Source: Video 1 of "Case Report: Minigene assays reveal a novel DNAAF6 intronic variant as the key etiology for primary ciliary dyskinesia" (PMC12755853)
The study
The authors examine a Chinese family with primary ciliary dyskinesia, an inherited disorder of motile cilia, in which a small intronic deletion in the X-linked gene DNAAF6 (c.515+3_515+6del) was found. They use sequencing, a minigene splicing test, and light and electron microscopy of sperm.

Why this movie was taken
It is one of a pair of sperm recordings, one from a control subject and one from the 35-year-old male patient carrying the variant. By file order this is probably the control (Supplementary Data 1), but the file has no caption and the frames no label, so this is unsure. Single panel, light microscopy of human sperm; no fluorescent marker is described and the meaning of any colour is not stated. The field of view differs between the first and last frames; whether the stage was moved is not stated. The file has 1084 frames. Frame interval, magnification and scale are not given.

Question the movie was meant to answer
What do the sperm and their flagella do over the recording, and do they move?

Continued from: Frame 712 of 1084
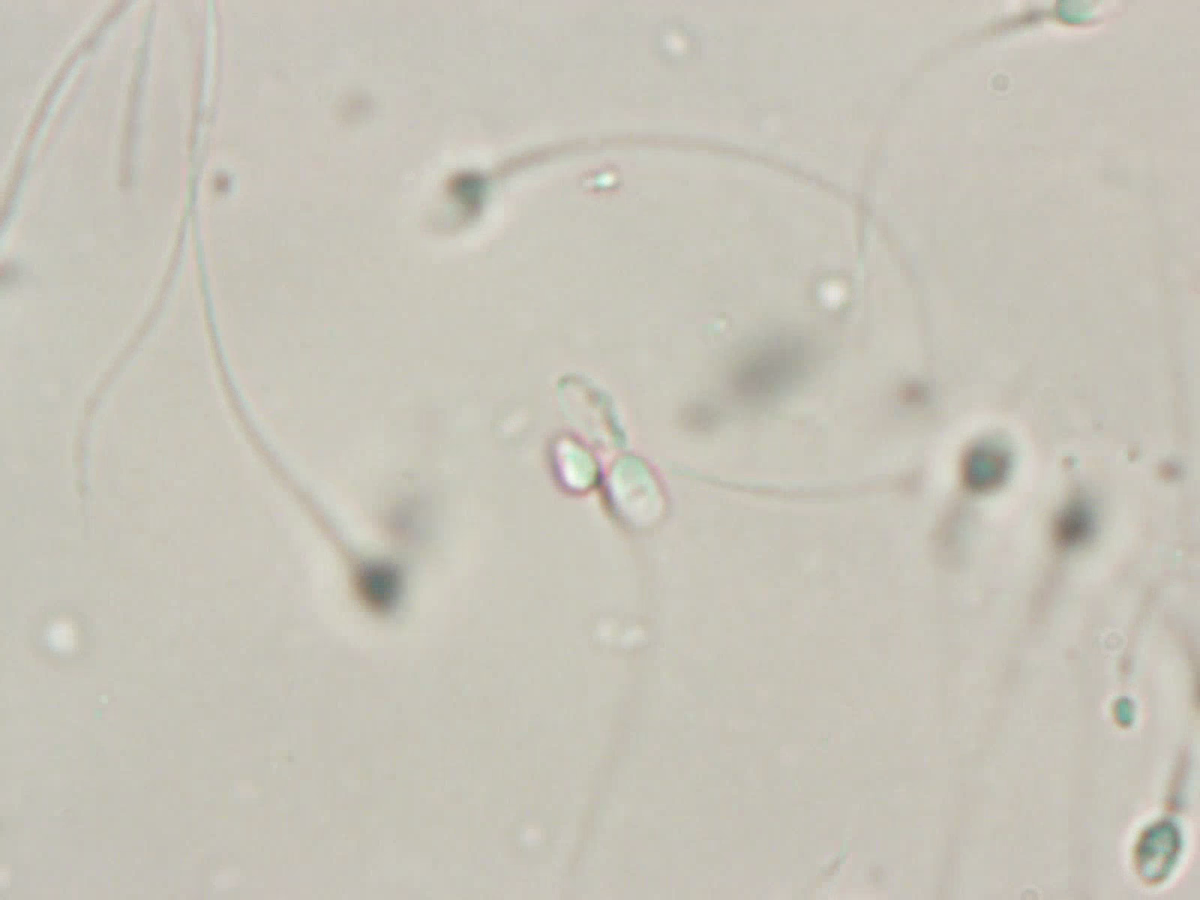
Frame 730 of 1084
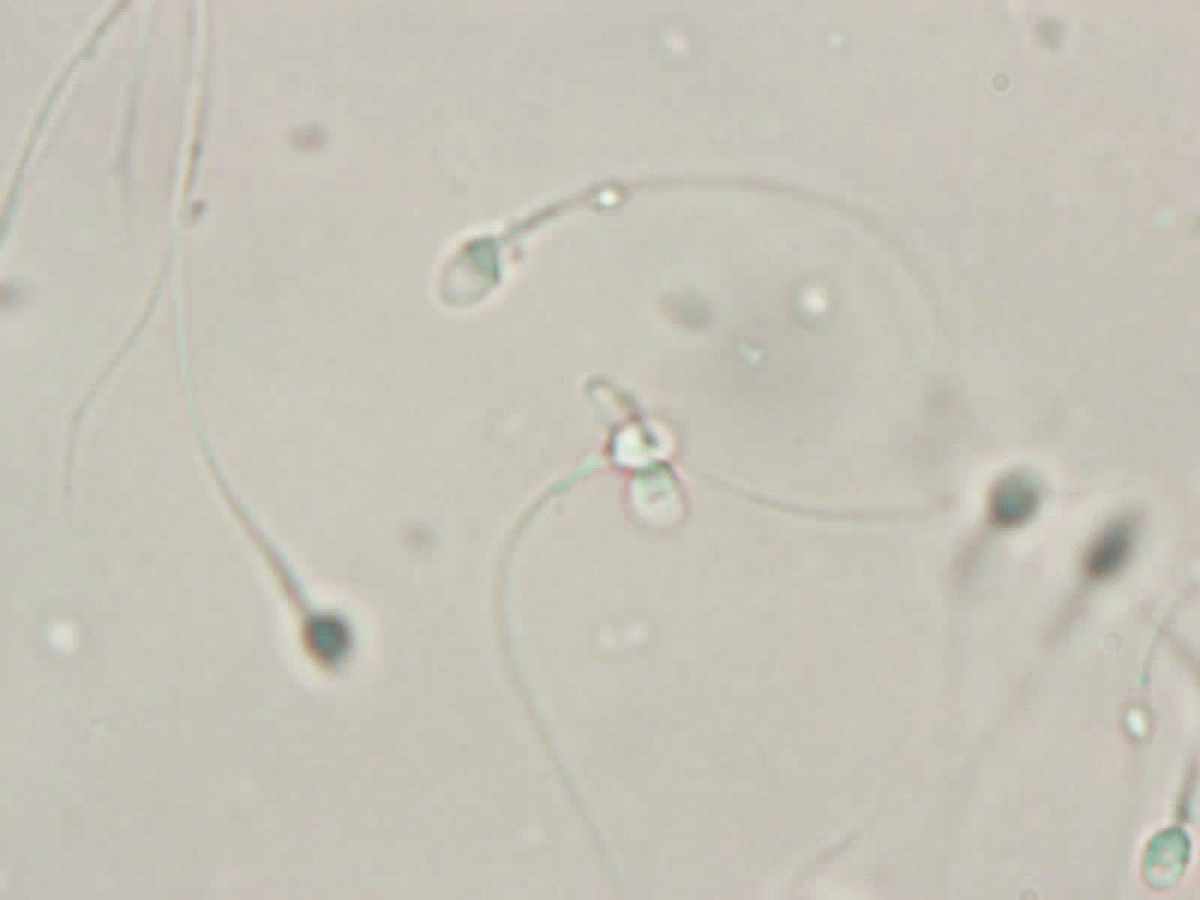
The tethered sperm of the central pair is still bending its flagellum and turning about its partner. Its tail passed beneath the partner and hung below. A few views later it leaves on the opposite side in a strong bow, and its head lies above rather than beside the other. This fits a dynein-driven bend becoming rotation because the heads stay joined, though much of the turn fell in an out-of-focus moment and its speed is unknown. With the tail clear of the partner, crossing alone cannot hold them, which favours adhesion between heads.

Before focus was lost, the swimmer passing the long-tailed sperm continued in even steps to the arched sperm's neck, so propulsion persisted.

A second round-headed drifter, to the right of the pair and separate from the neck-curled partner, also carries material at its neck. As focus swept through it, this appeared as a thin-walled, granular body, making retained cytoplasm likely there, though a coiled tail inside remains possible. Its neighbour has an oval head, thick midpiece and long, straight tail. Both still drift, as do the arched and long-tailed sperm. The donor remains unidentified.

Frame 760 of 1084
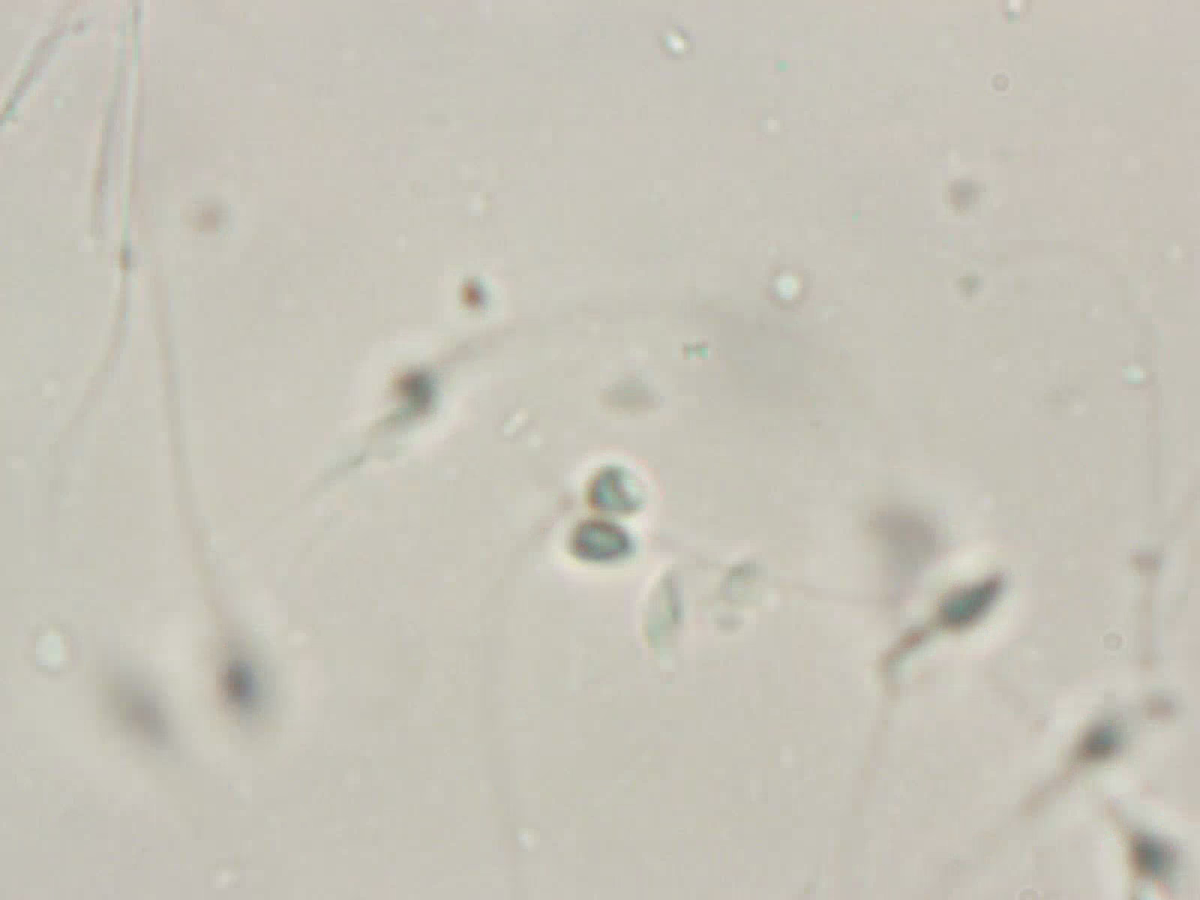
The slow sperm are now carried together more strongly, while others keep swimming. Late in the interval the arched sperm, the joined pair and both right-hand drifters all shift the same way by unequal amounts, and the long-tailed sperm slides mainly sideways. The arch is displaced almost unchanged, so this is probably fluid flow rather than beating.

The pair stays joined, but the tethered tail holds its bow whenever visible. Its beat has probably paused, although the heads still tilt and flow could turn them.

The round-headed drifter at the right now shows a narrow, pointed profile, so it has rolled or tilted. Its midpiece runs obliquely from the head, then kinks into the tail. I would revise my earlier choice: the neck structure is probably a bent midpiece with cytoplasm retained at the bend.

One defocused sperm runs up past this drifter in long steps, against the flow, and another comes in over the arched sperm and follows the line of its tail across the field (743–751). Crossing courses at such speed favour dynein-driven swimming. Motility remains mixed, donor unidentified.

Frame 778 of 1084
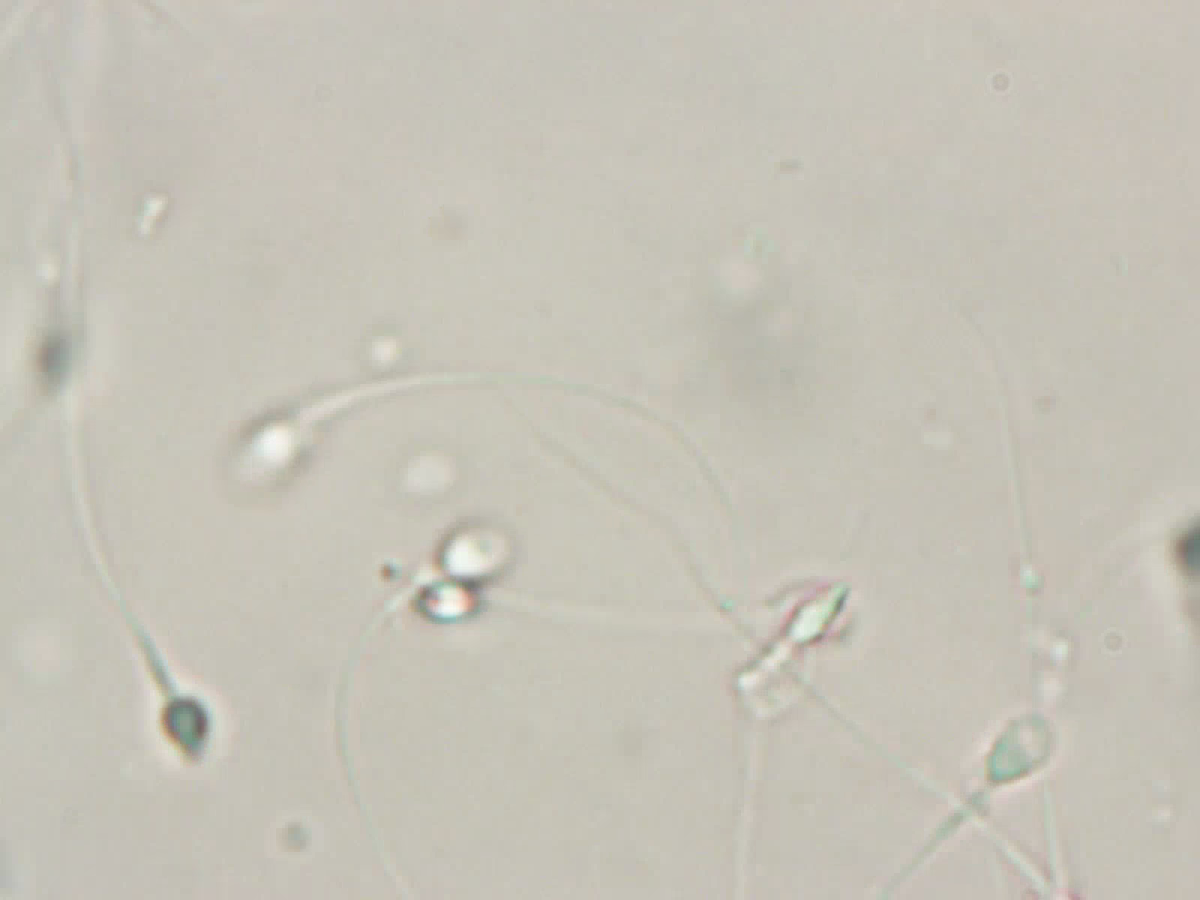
At least one sperm is clearly swimming, and a second probably is, while the slow cells are still carried along. The defocused sperm noted beside the round-headed drifter heads for the upper edge in long steps, its tail trailing, while the drifter and other neighbours move mainly sideways. Dynein-driven beating explains that contrast best. Another leaves head-first past the long-tailed sperm.

The pair and arched sperm shift farther than the long-tailed sperm and oval-headed cell, so unequal flow remains likely. Stage movement may add to it: some fixed marks persist through strong defocus and may lie in the optics, so such marks are weaker evidence against it than I suggested.

The pair briefly shows two narrow, parallel heads, then one broad and one smaller profile. The heads have rolled but stay joined, favouring adhesion, while the persistent tail bow gives no new sign of beating.

Sharp focus shows the drifter's oblique midpiece meeting its tail at a kink that holds a pale body, supporting cytoplasm retained at a bend. The donor remains unidentified.

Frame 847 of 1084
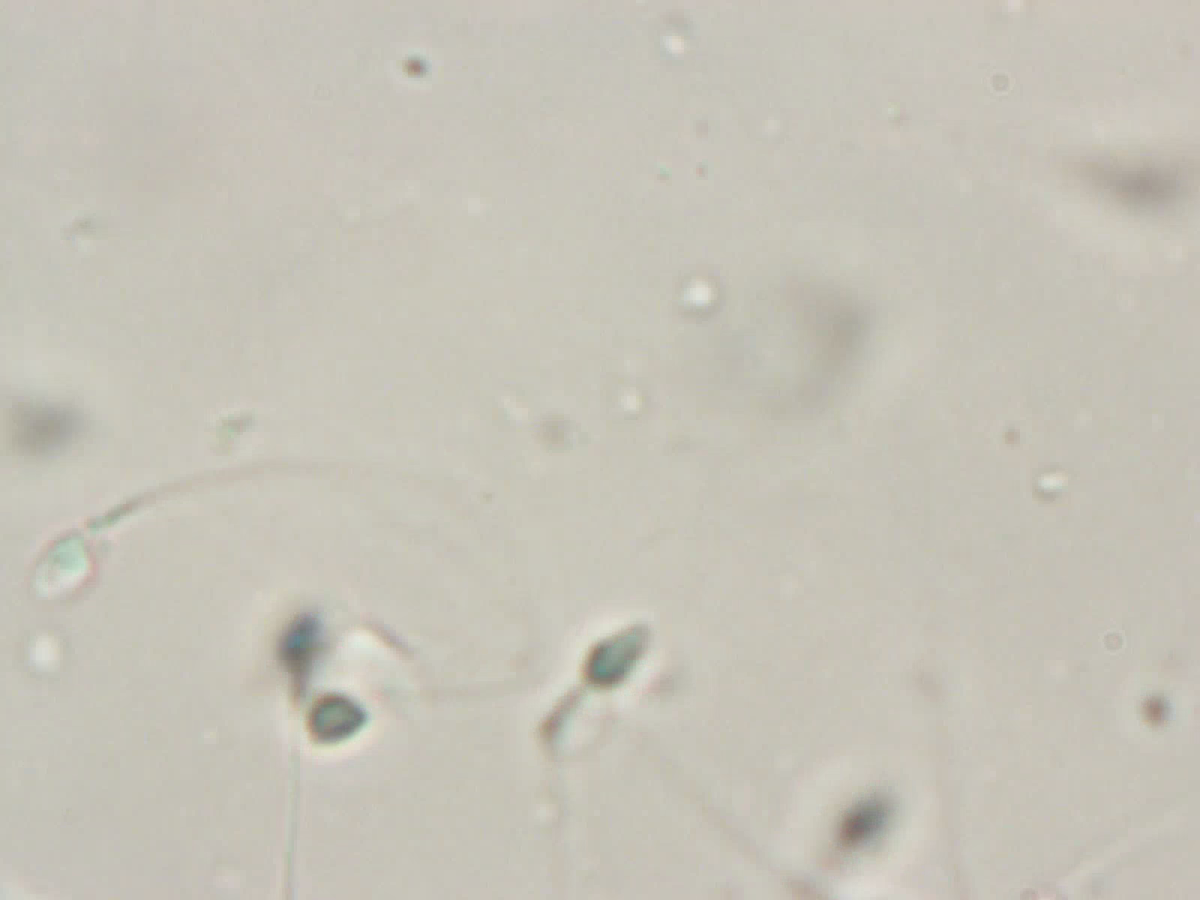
The slow sperm first move almost as one group, then nearly stall, while swimmers pass among them. The joined pair, arched sperm, round-headed drifter and oval-headed cell shift by similar amounts, so bulk flow or stage movement is likelier here than the unequal flow I favoured. The long-tailed sperm gains on them head-first as it leaves, which suggests slow dynein-driven swimming, though shear could contribute. Two fast sperm cross at the same time on different courses: one runs diagonally down past the arched sperm's tail toward the drifter (803–813), the other climbs away from the drifter to the far edge (801–811), each in even steps with the head leading. Only self-propulsion explains that against nearly still neighbours.

The pair holds its side-by-side heads and bowed tail until just before the end, then turns within one step: the heads now lie end to end and a nearly straight tail hangs below (843–847). The tethered cell has probably straightened its flagellum and pivoted about its partner, so its beat had paused rather than failed.

The drifter's kink shows a closed, thin-walled outline when sharp, fitting retained cytoplasm or a coiled tail segment. The donor remains unidentified.

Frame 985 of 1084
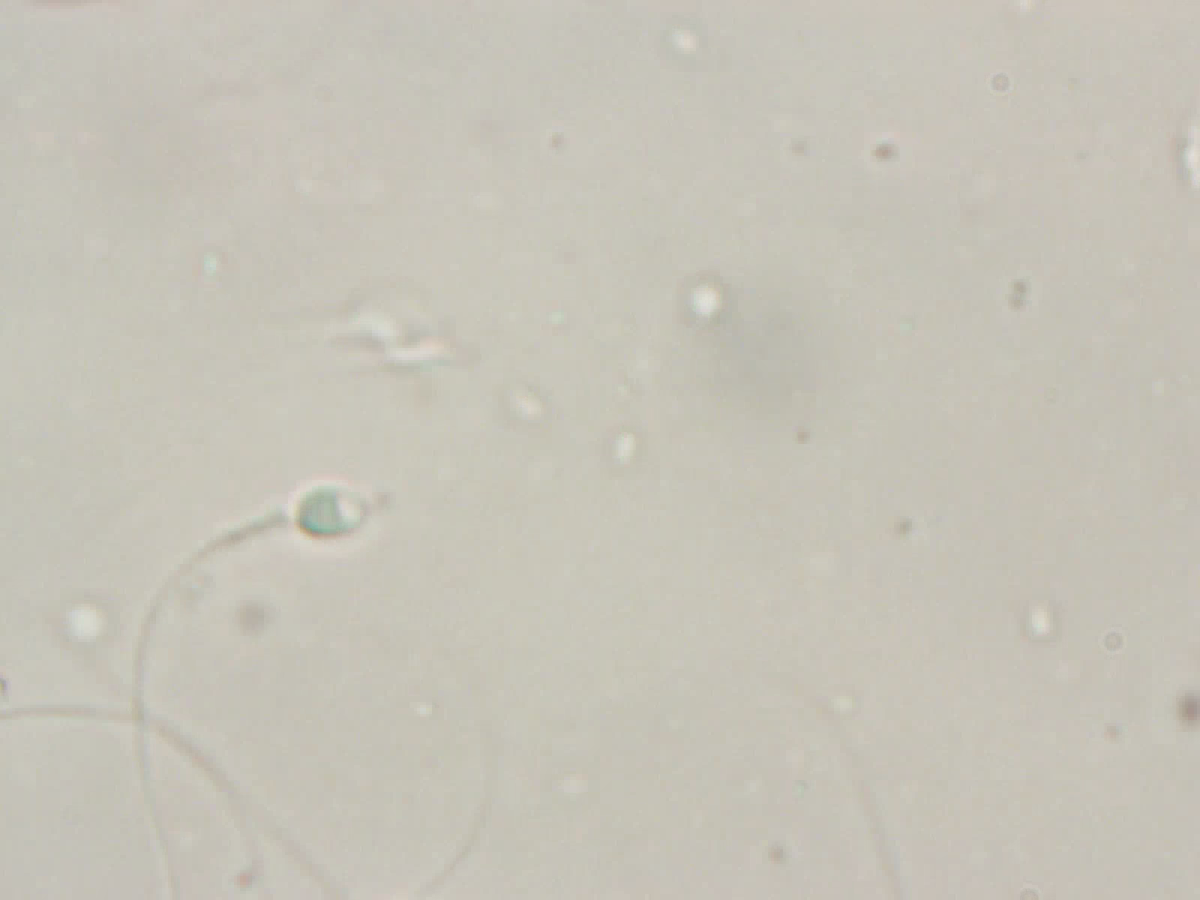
The familiar slow sperm are carried out of view, and the joined pair comes apart at the heads. The arched sperm leaves with its tail arch unchanged, and the kinked drifter is displaced together with the pair, so bulk flow or stage movement, not beating, best explains their exit. Fixed rings persisting through strong defocus must lie in the optics, so they cannot separate flow from stage movement.

The pair's heads stay end to end for several views. One then moves off sideways until it lies about a head length away, while its midpiece still runs to the loop at its partner's neck (857–875). Head adhesion had therefore loosened, and tail crossing or attachment at the loop may have held them a little longer.

The freed cell remains nearby, and after a strong focus loss it is probably the oval-headed sperm now in view, whose intact flagellum bends smoothly. Its head swings from one side to the other in a few views (977–985), which suggests renewed bending. Other sperm pass at speed, one coming down from the upper edge with its tail trailing and running past this head to the lower edge (949–961). The donor remains unidentified.

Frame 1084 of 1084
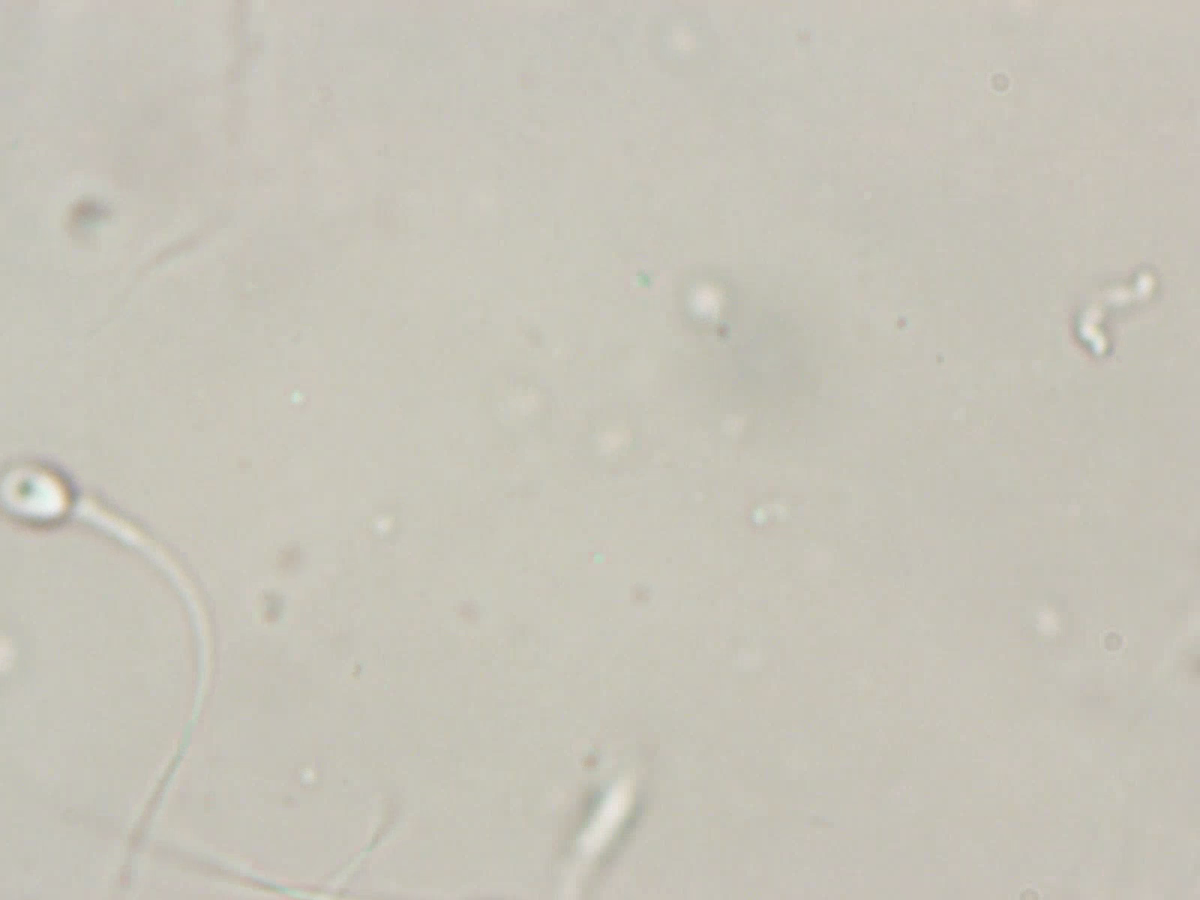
The recording ends with motile and passive sperm still mixed. Many swimmers cross in its middle part, on different courses. One climbs from near the oval-headed sperm toward the upper right, its head leading and a long straight tail behind (1013–1023); others run down past the oval-headed sperm's tail (991–1003), and a late one rises near the right edge (1077–1081). Dynein-driven beating explains such steady, differently directed progress better than the slow drift.

The oval-headed sperm first slides tailward with its bend unchanged. Its head then turns narrow, its tail straightens and, within three views (1043–1049), the head comes to face the other way with the tail bowed oppositely. The cell stays in view nearly throughout, so it probably rolled and reversed its bend rather than being replaced. The new bend holds to the end while the cell and nearby particles shift together and almost stall. It therefore looks like a cell that bends in rare bouts and is otherwise carried.

Across the movie, repeated head-first tracks argue against sample-wide dynein-arm failure and favour the control, but alone cannot identify the donor or exclude partial defects.

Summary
A human sperm swims when dynein arms slide the axoneme's microtubule doublets and bends travel along the flagellum; from other work, DNAAF6 helps assemble those arms. The frame interval is unknown, so times are frame numbers. From the first views (17–45) to the last (1077–1081) sperm swim head-first across the field in different directions, the faster ones covering about two head lengths every two frames, while other sperm drift about ten times more slowly with fixed hooks, loops or arches. Several swimmers yaw and flash broad then narrow (391–415, 423–461, 691–703), so they probably roll. Other sperm beat in bouts: a large-headed cell comes in, stalls, swings and leaves (527–661), and another creeps up to a drifter and lies head to head with it (583–673). That pair stays joined while one cell bends its tail and pivots (691–730, 843–847), then its heads come apart (857–861). From about 760 shared drift by flow or stage movement carries off the slow cells, but swimming continues. The last oval-headed sperm turns over once (1043–1049) and is otherwise carried.

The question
Yes, many sperm move by themselves. Head-first tracks in opposing directions past nearly stationary neighbours (17–45, 181–189, 261–271, 391–461, 573–598, 637–649, 697–712, 743–769, 801–813, 949–961, 1013–1023) cannot be one current. Other flagella keep their bends and are carried (hairpin tail, to 277; hooked tail, 553–673; arched tail, 673–847), and a few bend with little or no progress (527–661, 691–730). The beat waveform and frequency are not resolved, and changing focus hides too many cells to give a motile fraction. In the paired recording the tails are irregular and knobbly, keep their shape over long stretches, and no swimmer could be followed. In other work, tested men with DNAAF6 (PIH1D3) variants had static sperm flagella (PMC5309803). This movie is therefore very probably the control, although it carries no label.

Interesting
1. A slow swimmer reaches a drifter, and the two stay head to head (649–855) while one pivots; their heads later separate (857–861). This could be weak agglutination, from antibodies or sticky surface proteins, or chance contact with tail entanglement. Contact and separation are fairly sure, adhesion only moderately. Test with a mixed antiglobulin reaction or immunobead assay, and gentle washing.

2. Several sperm carry pale bodies or loops at the neck, one at a kinked midpiece (1, 730, 778). This could be excess residual cytoplasm from incomplete spermiogenesis, or a coiled tail. A lasting structure is fairly sure, its identity is not. Test with membrane and tubulin staining, electron microscopy, and comparison of motility with and without it.

3. Some sperm stop and start: they hold one tail shape for many views, then swing it over (561–583, 607–661, 977–985, 1043–1049). They could be beating in bouts, low in ATP, snagged, or moved by wakes. The pauses and swings are fairly sure, the cause unknown. Cells that never change shape may be dead. Test with faster imaging, viability dye, ATP reactivation of demembranated sperm, and per-cell staining for the outer-arm proteins of sperm, DNAH8, DNAH17 and DNAI1, which were absent or reduced in sperm of men lacking dynein assembly factors (PMC7909641).

